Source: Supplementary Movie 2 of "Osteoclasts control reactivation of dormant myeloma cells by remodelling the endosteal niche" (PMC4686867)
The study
The authors inject fluorescent mouse myeloma cells into mice of the matching strain (C57BL/KaLwRijHsd) and use two-photon microscopy to follow single tumour cells in intact long bones, asking where they go and how their surroundings affect them.

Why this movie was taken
It belongs to the first, descriptive part, filming the tibia of a living, anaesthetised mouse in real time around tail-vein injection of the cells. Green: 5TGM1 myeloma cells expressing eGFP. Red: vasculature, labelled by intravenous Alexa Fluor 680-albumin. Blue: bone collagen, by second-harmonic signal. Left panel: lateral XY view; right panel: axial XZ view of the same volume. Images were taken every 30 s; the printed clock runs from 0 to 8 min (read as hh:mm:ss plus a last field). The caption puts zero at injection, although the methods say cells were injected 2 min after imaging began. Scale bar 20 µm.

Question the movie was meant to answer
Do injected myeloma cells appear in the imaged volume, and if so, how do they behave relative to vessels and bone?

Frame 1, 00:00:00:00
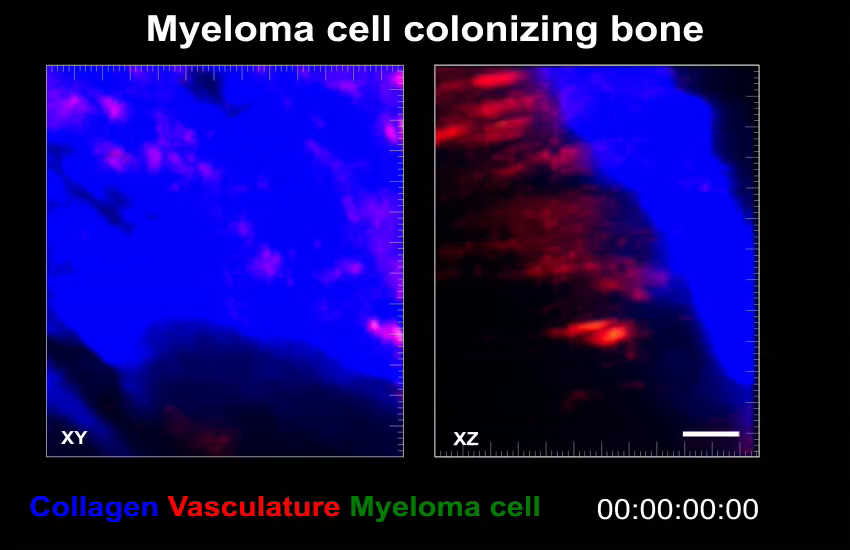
The tibia pairs a mineralised wall, built by osteoblasts from collagen I, with marrow fed by thin-walled sinusoids, where blood slows and cells pass between circulation and tissue. Albumin marks the plasma, but marrow sinusoids are leaky in other studies, so some of the dye may already lie outside vessels. Tail-vein-injected myeloma cells must cross the lung capillaries and return through the arteries before reaching this bed. Other work implicates CXCL12-CXCR4 signalling and VLA-4 binding to VCAM-1 in their homing and retention. This experiment asks whether single cells arrive, and whether they flow past, lodge in a vessel or leave it for the bone surface.

At time zero the tissue is perfused and no distinct eGFP-positive cell is visible, giving a baseline for recognising an arrival. The axial view shows collagen as an oblique wall a few tens of micrometres thick, with albumin-filled spaces on one side, probably marrow, reaching close to the bone surface. The albumin overlying collagen in the lateral view therefore need not mean vessels inside bone. The signal is patchy and streaked, so individual vessel walls cannot be traced. One intense patch, a short way from the bone, is probably a plasma-rich vessel segment, though its slightly mixed signal leaves some eGFP-channel contribution possible.

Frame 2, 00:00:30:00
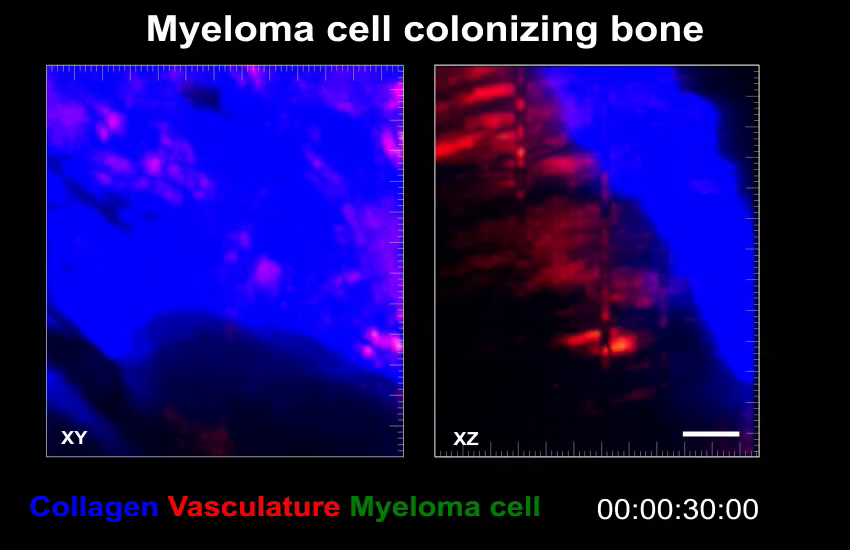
No myeloma cell has visibly lodged here yet: neither view shows a distinct eGFP-positive body. Blood can carry cells around a mouse within seconds, but many 5TGM1 cells are probably delayed in lung capillaries, and if injection followed two minutes of imaging, none has entered the blood yet. Early absence therefore says little about homing. In mouse skull marrow, sinusoidal blood moves at about 0.2 mm per second [PMC7156750], so a freely flowing cell could cross this roughly 130 µm field in under a second. Images 30 s apart mainly detect cells that slow or arrest.

The albumin-filled spaces keep their broad arrangement beside the bone, and the intense patch stays near its earlier position, supporting a fixed plasma-rich segment over a passing cell, although a stationary eGFP contribution remains possible. Local brightening is too small and uneven to show increased perfusion or leakage; the vertical seams crossing several tissues are imaging discontinuities, not new capillaries.

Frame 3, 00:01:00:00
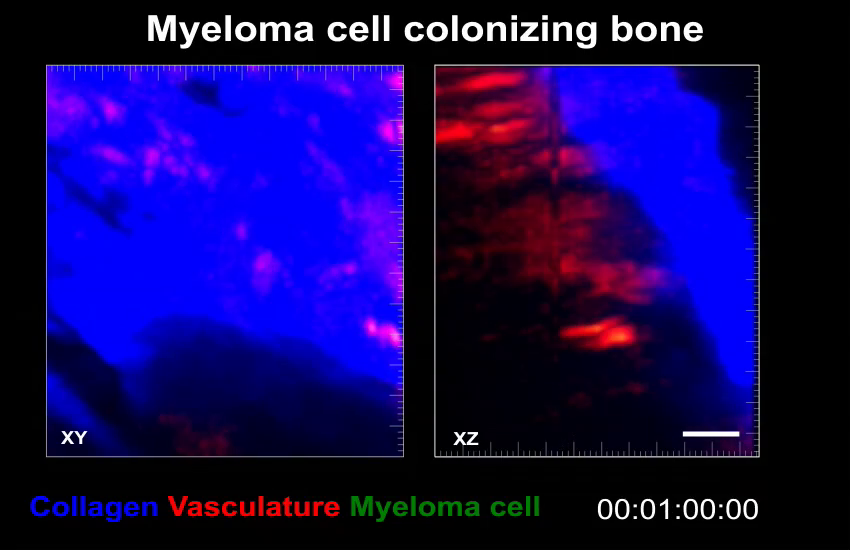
The marrow bed stays perfused and still holds no recognisable myeloma cell: no distinct eGFP-positive body has appeared in a vessel or against the bone. The albumin-filled spaces keep their arrangement beside the collagen wall, and their small shifts and uneven brightness look like tissue motion from pulse or breathing rather than remodelling or a spreading leak.

The intense patch, now free of the seam that split it, is a continuous elongated structure about 25 µm long, longer than a typical rounded plasma-cell-like tumour cell. Its shape and its presence since time zero favour a short plasma-filled vessel segment over a new arrival. The faintly mixed signal within it could be very strong albumin signal spilling into the eGFP channel, or a resident autofluorescent cell such as a macrophage; the frames cannot decide. If injection came two minutes into imaging, this is still the pre-injection baseline.

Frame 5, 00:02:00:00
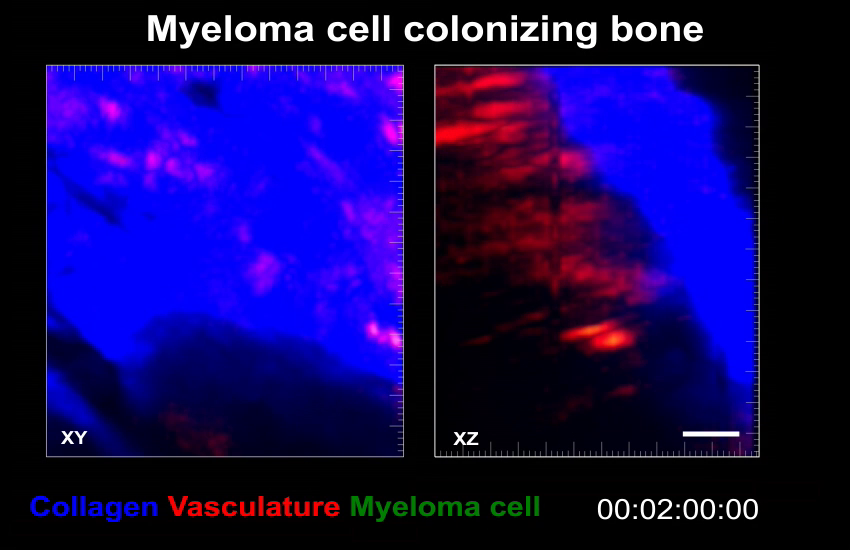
Two minutes in, the marrow bed still holds no recognisable eGFP-positive cell, so nothing has visibly arrested in a vessel or reached the bone surface. If the methods' timing applies, injection happens about now and everything so far is baseline; if the caption's applies, two minutes of circulation have delivered no cell that stayed here.

The intense plasma-rich patch shifts slightly with its neighbours and then returns, as expected if pulse or breathing moves the tissue; a crawling cell would change position relative to them. It now resolves into two adjoining lobes, perhaps a bent vessel or two neighbouring segments. My earlier argument from its 25 µm length was too strong, because poor depth resolution probably stretches objects in the axial view; its presence since time zero remains the better evidence against a new arrival. Faint albumin streaks deeper in the marrow may be a thin connecting vessel, but they are too weak to show a change in flow or leakage.

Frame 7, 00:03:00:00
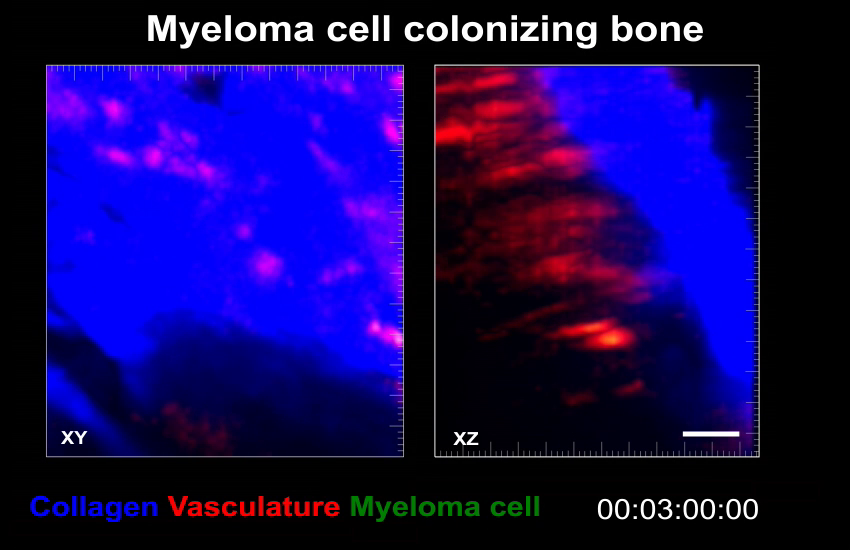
No eGFP-positive myeloma cell has stopped in this marrow volume by three minutes. If the methods' timing holds, tumour cells have had only about a minute in the blood. Arrest here should be rare anyway: in other studies bone receives a modest share of cardiac output, and this volume is a minute part of the marrow, so most injected cells will lodge elsewhere or keep circulating.

The plasma-filled spaces hold their arrangement along the collagen wall, but their albumin signal has been climbing: one compact marrow patch is now about 1.5 times as bright as at time zero, while the collagen signal stays level. Both views project the whole volume, so a small focal shift explains this poorly. Labelled plasma may be filling the spaces more completely, though changed detection in that channel is possible. The darkest gaps deeper in the marrow, probably packed with unlabelled haematopoietic cells, stay nearly empty, so no leak into them is evident. The two-lobed intense patch persists, with a thin albumin streak running toward it, modestly favouring connected vessel segments. The deeper streaks change without a consistent direction, so they do not show a cell travelling through.

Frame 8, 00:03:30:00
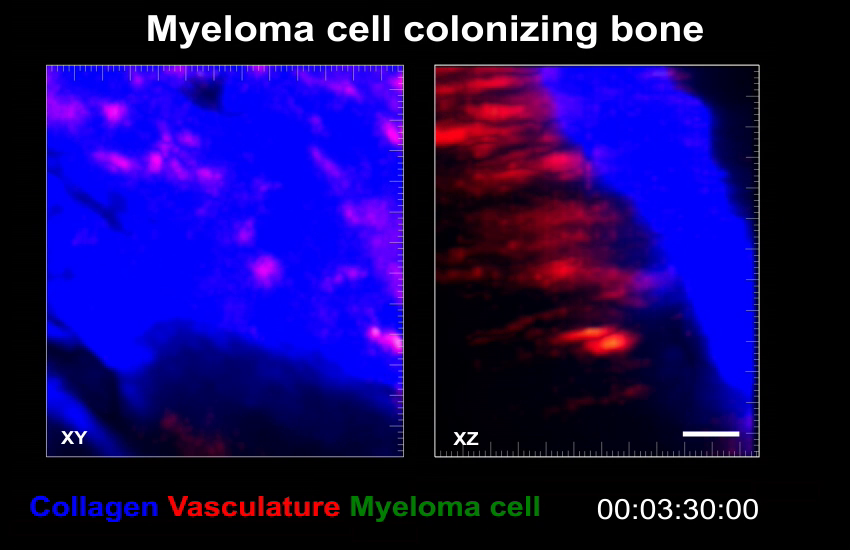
No myeloma cell has arrested in this marrow volume by three and a half minutes; neither view contains a distinct eGFP-positive body. What changed is tissue position. The lower bone edge and the faint albumin patch beyond it moved together by several micrometres in the lateral view, while vessels farther up moved less. That fits the leg moving or settling, with a small tilt or focal change, rather than cells migrating.

The same shift probably explains why a dark, collagen-poor slit in the bone now looks longer. Osteoclasts take hours to days to excavate a cavity this size, so the volume has more likely cut through more of an existing lacuna, canal or surface groove. No clear albumin signal runs along it, so it cannot be called a perfused vessel.

The intense plasma-rich patch keeps its place among neighbouring albumin-filled spaces. Its lobes partly merge, further evidence that their separation depends on the optical section rather than on two cells meeting.

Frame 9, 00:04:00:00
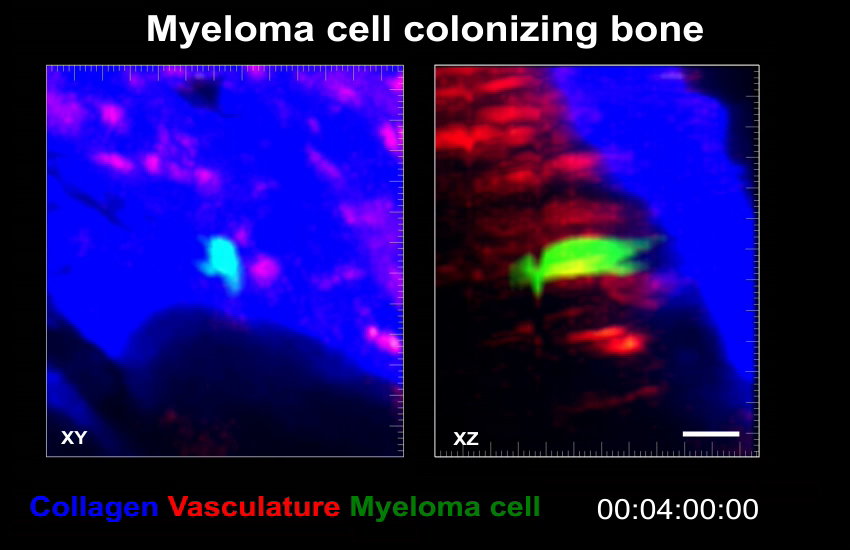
A myeloma cell has arrived: a strongly eGFP-positive body now lies in marrow that held none 30 s earlier. A crawling leukocyte covers only about 5 µm in that time, so blood almost certainly delivered it. It fills many successive depth planes, which a freely flowing cell would not, so it has slowed or stopped, perhaps wedged in a narrow sinusoid or held by adhesion molecules. Whether it stays is still open.

The lateral view places the cell about 15 µm beside a compact albumin patch rather than on it, and its own footprint showed almost no albumin 30 s earlier. The apparent overlap in the axial view therefore comes from projecting two neighbours onto each other. Its sudden arrival still argues for a position inside a vessel, perhaps one too thin or deep to show plasma here, but albumin does not confirm it. In the lateral view the cell is about 15 by 20 µm, plausible for one deformed cell. Its roughly 55 µm axial length and notch probably reflect depth blur and movement during the scan, so its tapered end near the collagen does not prove bone contact.

The older plasma-rich patch persists separately and lacks comparable eGFP, strengthening its reading as a vessel.

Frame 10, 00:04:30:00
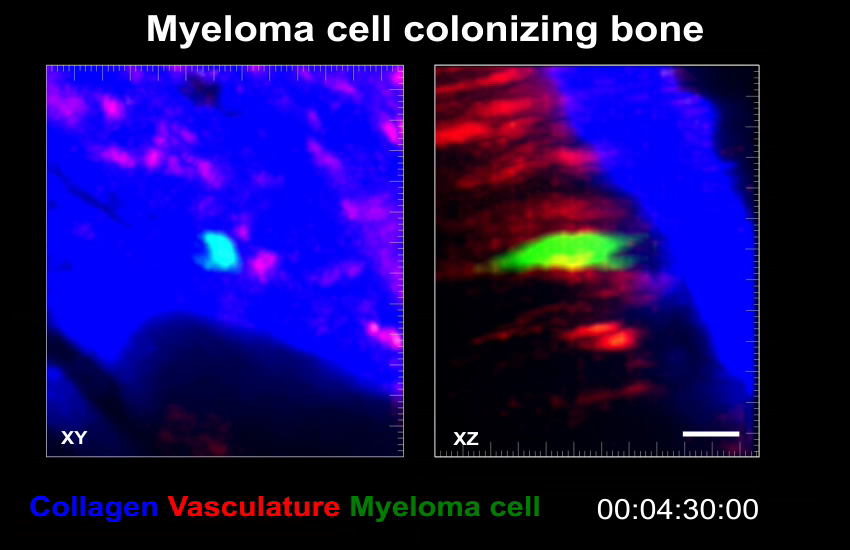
The myeloma cell has been held in place for at least 30 s. Even slow sinusoidal blood, at about a tenth of a millimetre per second in other studies, would have carried it millimetres away. Instead the eGFP-positive body keeps its position beside the same albumin patch, and its small axial displacement is shared with the bone and vessels, so the tissue moved rather than the cell. Wedging in a narrow segment or adhesion, perhaps VLA-4 binding endothelial VCAM-1, could hold it; this movie cannot separate them.

In the lateral view the cell has lost its tail and is more compact, about 15 µm across. It may have rounded up after being stretched by flow, but motion during the previous scan could also have drawn out the tail. The axial notch vanished along with the seam through neighbouring vessels, confirming it was an artefact. Albumin appears to overlap one edge only in the axial projection; in the lateral view the patch still lies beside the cell. Nothing shows exit or bone contact.

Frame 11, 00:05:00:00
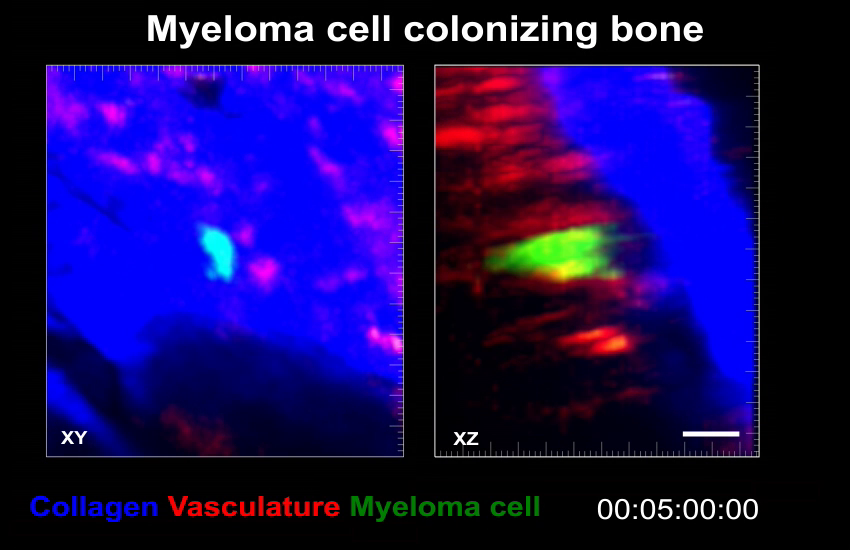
The myeloma cell remains held a minute after it appeared, but is changing shape. It has lengthened along the bone's long dimension in the lateral view from about 14 to 20 µm, while narrowing slightly, and the axial view shows the same widening. Neighbouring albumin-filled spaces shift about 2 µm without a comparable stretch, so some deformation of the cell itself is likely, although motion during the scan could contribute. The cell's centre did not follow that shift, a first hint that it may slip slightly. Blood may be pulling on a cell anchored at one point, or pressing it into a narrow sinusoid; active spreading on endothelium is also possible, but 30 s is short for that. The rounding I suggested earlier was therefore not a lasting state.

The cell's bone-facing end now stops farther from the collagen, and its thin, frayed streaks are probably depth blur or motion rather than protrusions. The neighbouring albumin patch remains beside the cell in the lateral view, so arrest in a vessel rests on the way it arrived and stayed, with no sign of exit.

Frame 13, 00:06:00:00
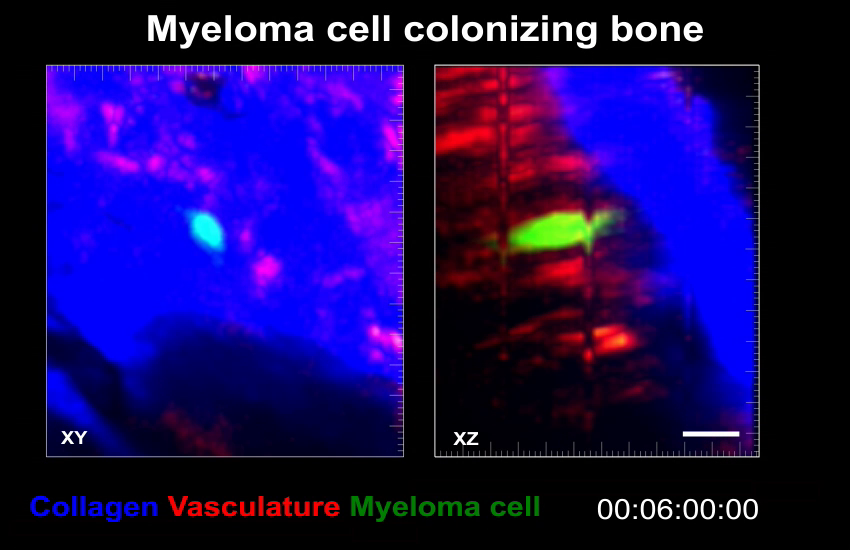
The myeloma cell is no longer strictly fixed: it has shifted about 8 µm along the bone relative to its surroundings, mostly in the first 30 s, and become more compact. Both views show the displacement, while the neighbouring albumin patches move only a micrometre or two, so this is not tissue motion. Its trailing end drew in about 11 µm while the leading end advanced about 5 µm, shortening it from roughly 20 to 15 µm. Slow flow-driven slippage as adhesions give way or a wedged cell rounds up would fit; crawling is possible, since several micrometres per minute is within leukocyte range, but one short step cannot establish it.

The albumin patch now looks separate behind the cell in the axial view because the cell has moved past it. In the lateral view the two were already side by side, so this separation shows neither a vacated plasma space nor exit. The cell's footprint still carries little albumin, which neither places it outside a vessel, since a cell plugging a sinusoid excludes plasma, nor inside one. The axial taper toward collagen lengthened, then withdrew, so bone contact remains unsupported.

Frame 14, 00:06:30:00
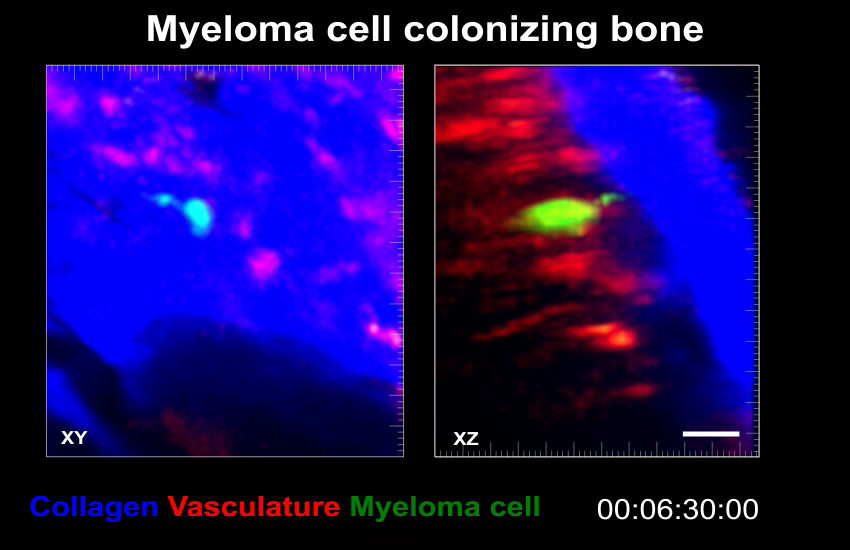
The myeloma cell has changed from a compact body into one with a narrow, bulb-ended extension, and the rest of it has slipped about 5 µm past its neighbours. The extension reaches roughly 13 µm sideways from the body in the lateral view and lies on its bone-facing side in the axial view, at the same level along the bone. That agreement, plus the absence of a seam here, makes it cell material rather than blur, unlike the frayed streaks I discounted earlier.

Its shape is less certain, because each depth plane is recorded at a slightly different moment and the bulb is offset abruptly from the planes below it. The cell may have jumped sideways partway through the scan, leaving old and new positions in one image. If the extension is real, a pseudopod is possible, though growing this far in 30 s would be fast; flow could be drawing out an anchored piece of the cell or pushing it into a narrow branch, and a shed fragment is also possible. In the axial projection the tip lies within a few micrometres of the collagen, but that outline pools bone from across the whole field, so it is only a weak hint of approach. With no vessel wall resolved around it, exit remains unproven.

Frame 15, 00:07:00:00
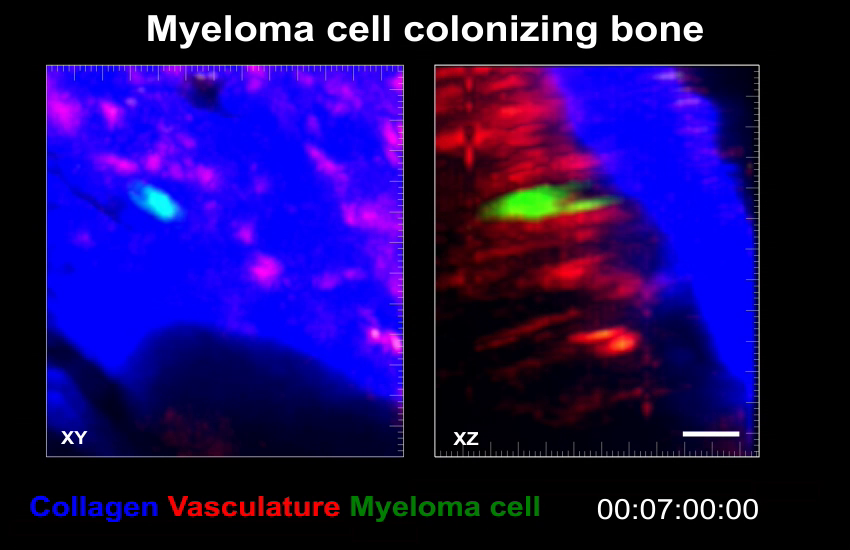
The myeloma cell has moved its bulk to where the bulb-ended extension lay, about 15 µm sideways in the lateral view, leaving its former site empty. Neighbouring albumin patches shift only about 2 µm, so the tissue did not carry it. The cell is now a spindle, roughly 22 by 10 µm. This makes the extension more likely a leading part of the cell than a shed fragment, as if the cell passed through a tight space. It would also fit a single quick slip that was already under way when the bone-facing planes were recorded 30 s ago.

Around 30 µm per minute is fast for crawling, even for most leukocytes, so blood pressure pushing a deformable cell through a narrow sinusoid probably contributes; amoeboid movement remains possible. The new footprint shows almost no albumin and no resolved vessel wall, so whether it crossed endothelium is unknown.

In the axial view its main mass now lies about 9 µm farther from the collagen, further weakening any approach to bone. Two thin streaks still point toward bone, but they could be trailing cytoplasm or blur from movement during the scan.

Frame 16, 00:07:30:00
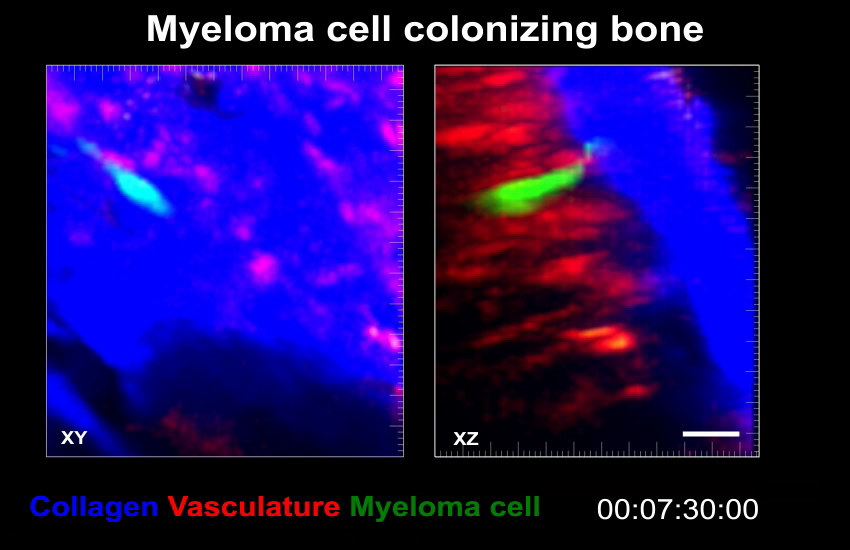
The myeloma cell, or its leading part, has advanced about 20 µm along its own long axis, and its bone-facing end now overlaps the collagen outline in the axial projection. In the lateral view the body shifted about 8 µm along that axis, while a thin extension with a narrow neck reaches roughly 15 µm beyond it, making the whole over 40 µm long. A faint separate eGFP-positive spot lies farther ahead, at the edge of the imaged field. Nearby albumin patches barely moved, so the tissue did not carry the cell.

As at 6:30, the bone-facing planes are offset abruptly forward from the rest. The neck may be a real constriction or process, or the cell may have moved while successive depth planes were recorded. The advance is fast for an actin-driven protrusion, so blood pressure probably helped push the cell through a narrow vessel or canal; a pseudopod remains possible.

For the first time, albumin overlaps the neck in the lateral view as well as the axial one, fitting a route in or along a vessel. The collagen overlap does not show contact or entry into bone, because the axial outline pools bone from across the whole field. The earlier bone-facing streaks are gone, so they were blur or have retracted.

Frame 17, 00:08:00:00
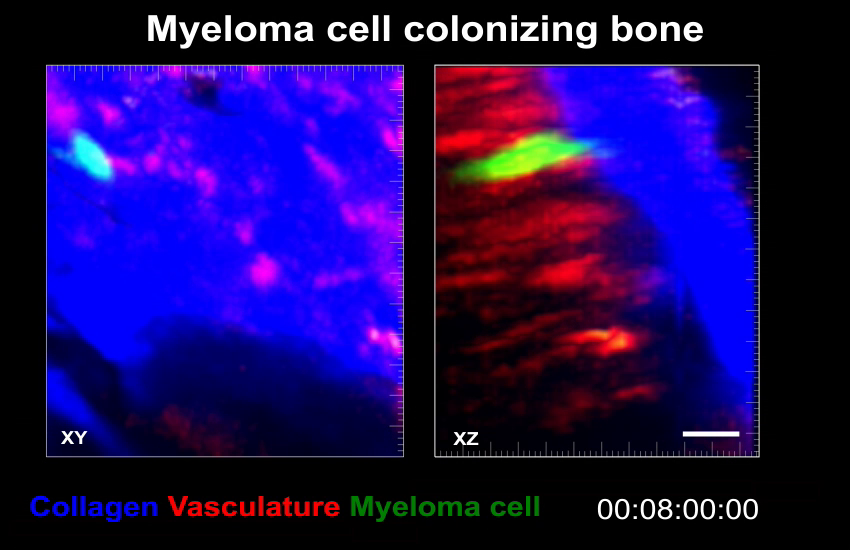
The myeloma cell has moved the rest of itself to where its leading part lay: in the lateral view its body travelled about 20 µm and is now roughly 22 by 13 µm. The trailing end travelled about 24 µm while the front advanced much less, and neighbouring albumin patches barely moved. This repeats the sequence between 6:30 and 7:00, which could be a process followed by the bulk or a quick slip caught partway through a scan. At around 40 µm per minute, blood pressure squeezing a deformable cell through a tight channel remains likelier than crawling alone.

The cell now overlaps albumin over a small trailing part in the lateral view, where plasma lay beside the former neck, favouring a route in or along a vessel. A thin extension ahead of it reaches the edge of the imaged field. Its bone-facing taper overlaps the collagen outline more broadly, consistent with a position close to bone without proving contact or entry.

Albumin has also become visible in parts of the lower marrow that were dark at the start, while collagen signal stays level. Slow leakage from sinusoids would fit, but a change in detection is not excluded.

The movie therefore shows arrival, retention and displacement near bone within four minutes; vessel exit and lasting colonisation remain undemonstrated.

